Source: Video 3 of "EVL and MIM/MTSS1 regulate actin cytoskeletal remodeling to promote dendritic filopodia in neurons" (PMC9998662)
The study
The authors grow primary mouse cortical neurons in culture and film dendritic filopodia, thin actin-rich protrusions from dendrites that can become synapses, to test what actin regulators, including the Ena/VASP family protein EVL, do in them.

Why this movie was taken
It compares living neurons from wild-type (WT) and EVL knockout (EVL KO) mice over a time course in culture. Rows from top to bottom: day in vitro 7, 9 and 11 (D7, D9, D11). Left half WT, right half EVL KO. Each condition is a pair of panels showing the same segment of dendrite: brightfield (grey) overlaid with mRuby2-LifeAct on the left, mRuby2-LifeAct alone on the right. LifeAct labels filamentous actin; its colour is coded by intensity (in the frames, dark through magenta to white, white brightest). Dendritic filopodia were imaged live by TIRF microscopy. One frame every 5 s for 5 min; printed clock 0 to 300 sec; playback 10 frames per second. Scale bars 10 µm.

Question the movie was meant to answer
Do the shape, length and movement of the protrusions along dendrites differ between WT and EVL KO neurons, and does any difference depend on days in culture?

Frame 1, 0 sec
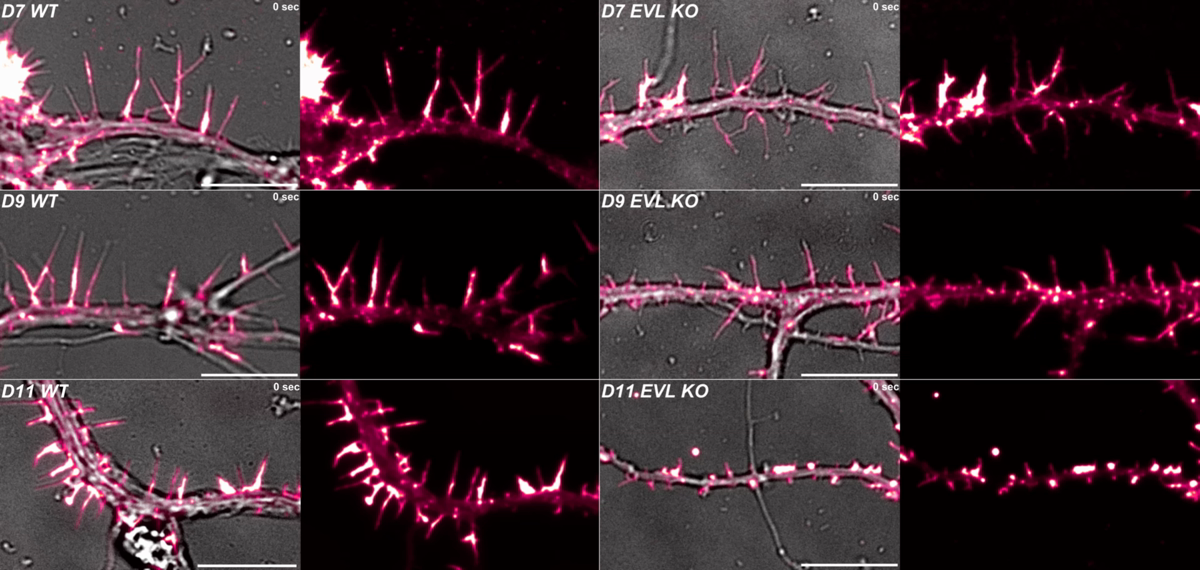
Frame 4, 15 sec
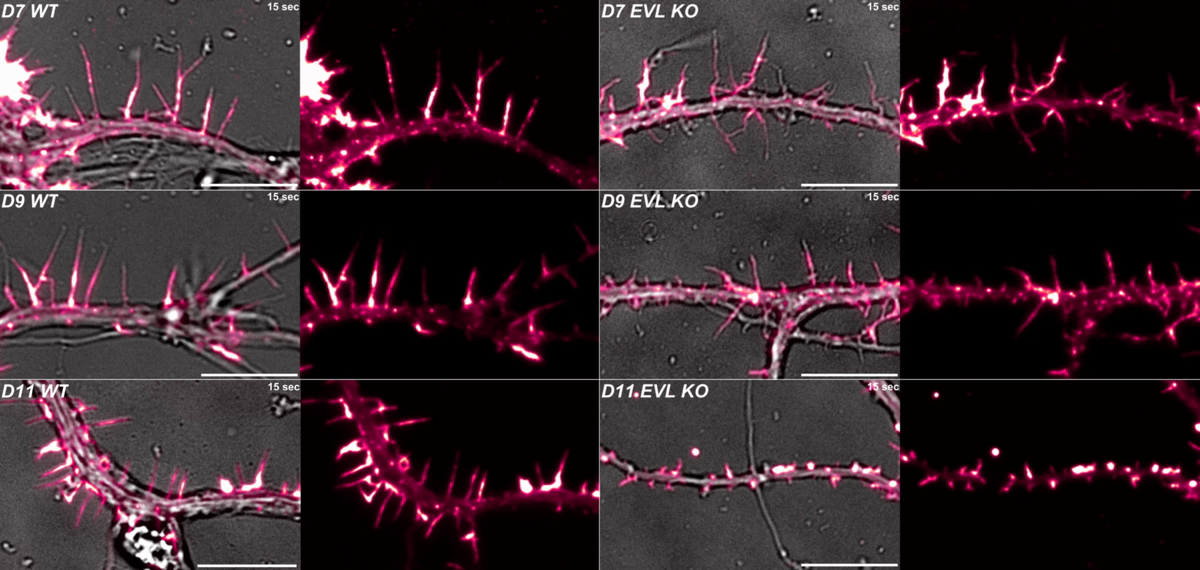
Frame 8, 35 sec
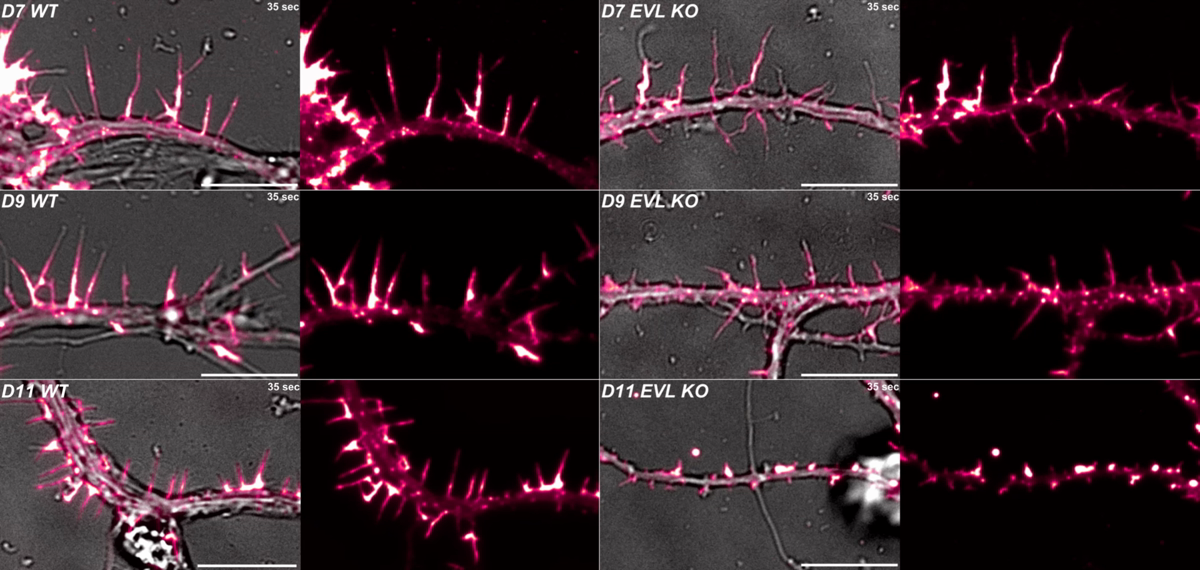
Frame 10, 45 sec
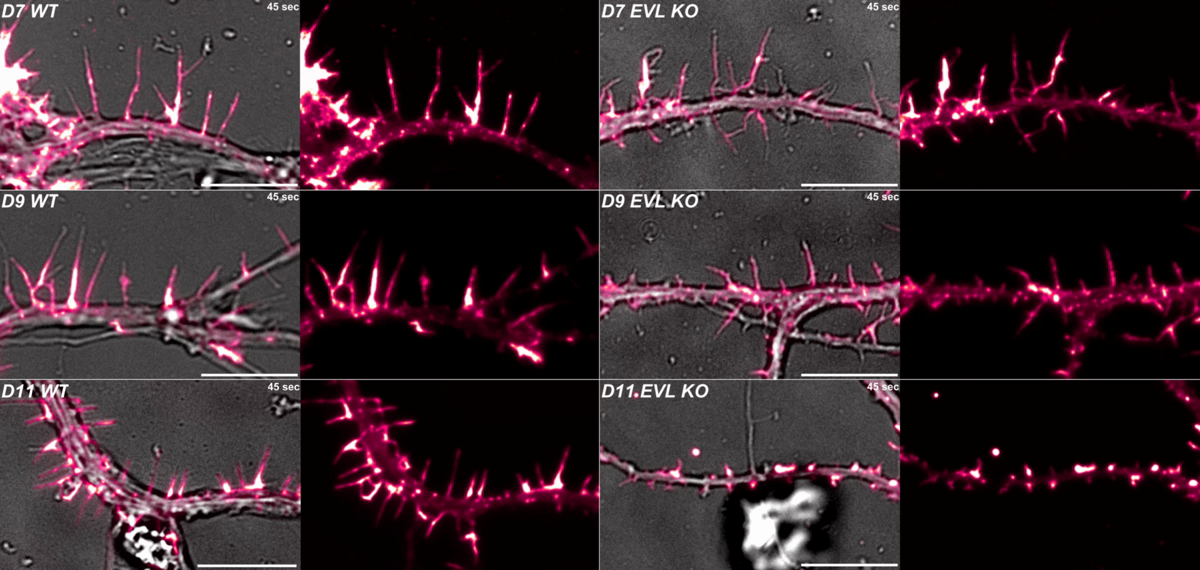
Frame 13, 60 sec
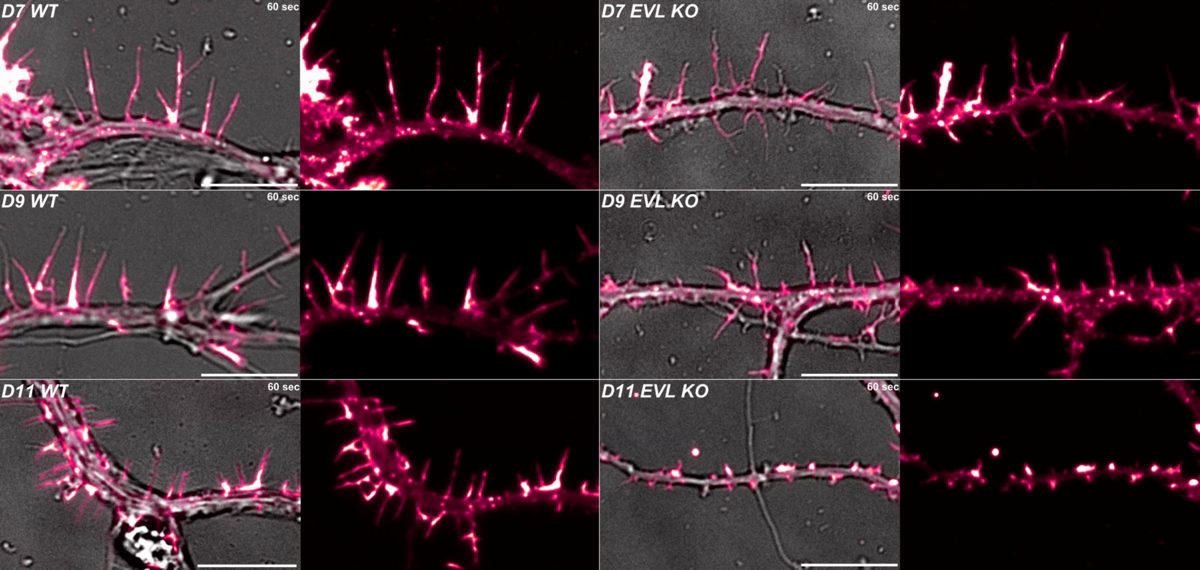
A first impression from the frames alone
Filopodial forks hold their height while actin clusters nearby flow rearward. Seen: both forks keep two arms, and their branch points stay at roughly the same height for 5 min, although LifeAct in each arm and stem repeatedly drains and refills. On the same D9 WT dendrite, a streak in another filopodium descends at about 3 µm per min (earlier note). Inference: a fork built into a bundle moving at that speed should reach the base within the movie. So the branch may be held by membrane, adhesion or a static core that mobile filaments slide past, or flow may be much slower in forked shafts. None of the notes draw this consequence. It bears on whether filopodia contain two actin populations, one stationary and one flowing.

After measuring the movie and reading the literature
Filopodial forks stay put; actin drifts in some
Five of six measured forks in the thin protrusions of dendrites held their position for minutes, and in two of the four tested for it actin moved toward the fork along an arm, but movement past the fork into the stem was not detected, so what holds forks is still open.

Tests that the claim needs and that could not be made come first: no marks were bleached or activated across a fork, and there is no membrane or adhesion label. Passage of actin from an arm through a fork into its stem was looked for in three forks and found in none; two of those stems are very short and one path is partly saturated, so this is absence of evidence.

The static part of the observation is right. The D7 fork drifts 0.016 µm/min and the D9 fork has no slope, with negligible stage drift. Over all movies five of six forks hold: V1 fork A and the V2 fork in 61 of 61 frames, the V9 fork in 167 of 178 over 44 min. V1 fork B does not hold cleanly, 44 of 61.

The flow part is right for two of four forks. In D9 the right arm moves baseward at 2.5 µm/min, and at 3.2 once the frames with a sliding junction are removed; beside the kink it is 0.8. In the V2 EGFP control both arms move at 0.7-1.1 µm/min while the dendrite does not. The D7 shaft, V1 fork A and the D9 left arm show no resolvable flow, although the method recovers synthetic movement of 1-3 µm/min. Soluble EGFP in V2 moves about as fast, less certainly, so those features may be thickness waves.

The first reader missed an event on the same D9 arm. A junction with a thin bridge slid about 1.5 µm at 1.3 µm/min and parked level with the fork. Junctions are therefore not always held; this is one event, and a shortening bridge explains it too.

I favour, at about even odds, a fork as a balanced shape of the protrusion whose actin is renewed, not a mark on one moving bundle. Little flow in forked shafts is the main rival and is as good for D7 and V1. Adhesion may contribute. A stationary core is untested.

The paper counts forks, plots the D7 fork as a fixed outline and shows rearward streaks, without comparing them; Figs. S5 and S1 add nothing on forks over time. The nearest paper opened reports mixed, weakly retrograde actin motion in spines (PMC2771285). What is left is a small addition: fork position measured beside arm movement in two forks, and one sliding, parking junction.

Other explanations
1. Little or no filament flow in forked shafts, actin turning over in place, about 25%. For: D7 and V1 A near 0 µm/min; 0 of 3 stems. Against: D9 arm 2.5-3.2 and V2 arms 0.7-1.1 µm/min.
2. Adhesion pins the branch or an arm tip, about 15%; it could also supply the force in the best explanation. For: the D7 side arm points to stationary debris. Against: that arm still changes length. No adhesion label.
3. A stationary actin core past which mobile filaments slide, about 5%. No test possible with LifeAct alone; no evidence.
4. Artefact or projection overlap, about 5%. Drift is excluded in the main movie. Two filopodia touching near the base cannot be excluded for the D9 V. Methods state drift alignment and intensity equalisation, but a neighbouring junction moves in the same frames.

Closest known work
PMC2771285 (opened in passages): single-molecule tracking in dendritic spines, mixed retrograde and anterograde filament motion, net retrograde about 138 nm/min. Same: actin moves within a dendritic protrusion, heterogeneously. Differs: spines, no forks, slower net speed.
PMC9998662 (source, opened): same movie; forks counted, rearward flow shown, the two not compared.
Listings only, not opened: PMC8960877 (actin core twists), PMC2910478 (some filopodia stationary), PMC2639383 (Arp2/3 puncta in filopodia). Tatavarty 2012, Chazeau 2015 and Marchenko 2017 are cited by the source and were not read.
Left as new: measured fork position beside measured actin movement in the same arm (2 forks), and one junction that slides and then parks. Seven searches of titles and abstracts found no match, which is weak evidence of absence.

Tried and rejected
Lagged correlation of unfiltered kymographs was dominated by zero shift; replaced by high-passed multi-lag estimates with synthetic controls. Template matching slid along the D7 shaft (SD 4.8 px); line fit preferred. My earlier claim that actin flows through the fork: withdrawn after stem measurements. The worry that the D9 arm speed came from the sliding junction: rejected, speed persists without it. The worry that V2 movement is whole-dendrite motion: dendrite control 0.0 [-0.5, 0.2]. Unresolved estimates: D7 side arm 0.4 [0, 3.8]; D7 unforked A 4.0 [-1.3, 4.0], B 1.9 [0, 2.9], C 4.0 [-3.7, 4.0]. EVL KO junctions viewed, not scored. Blebbistatin in V9, the natural drug test, seen at three frames and not measured.

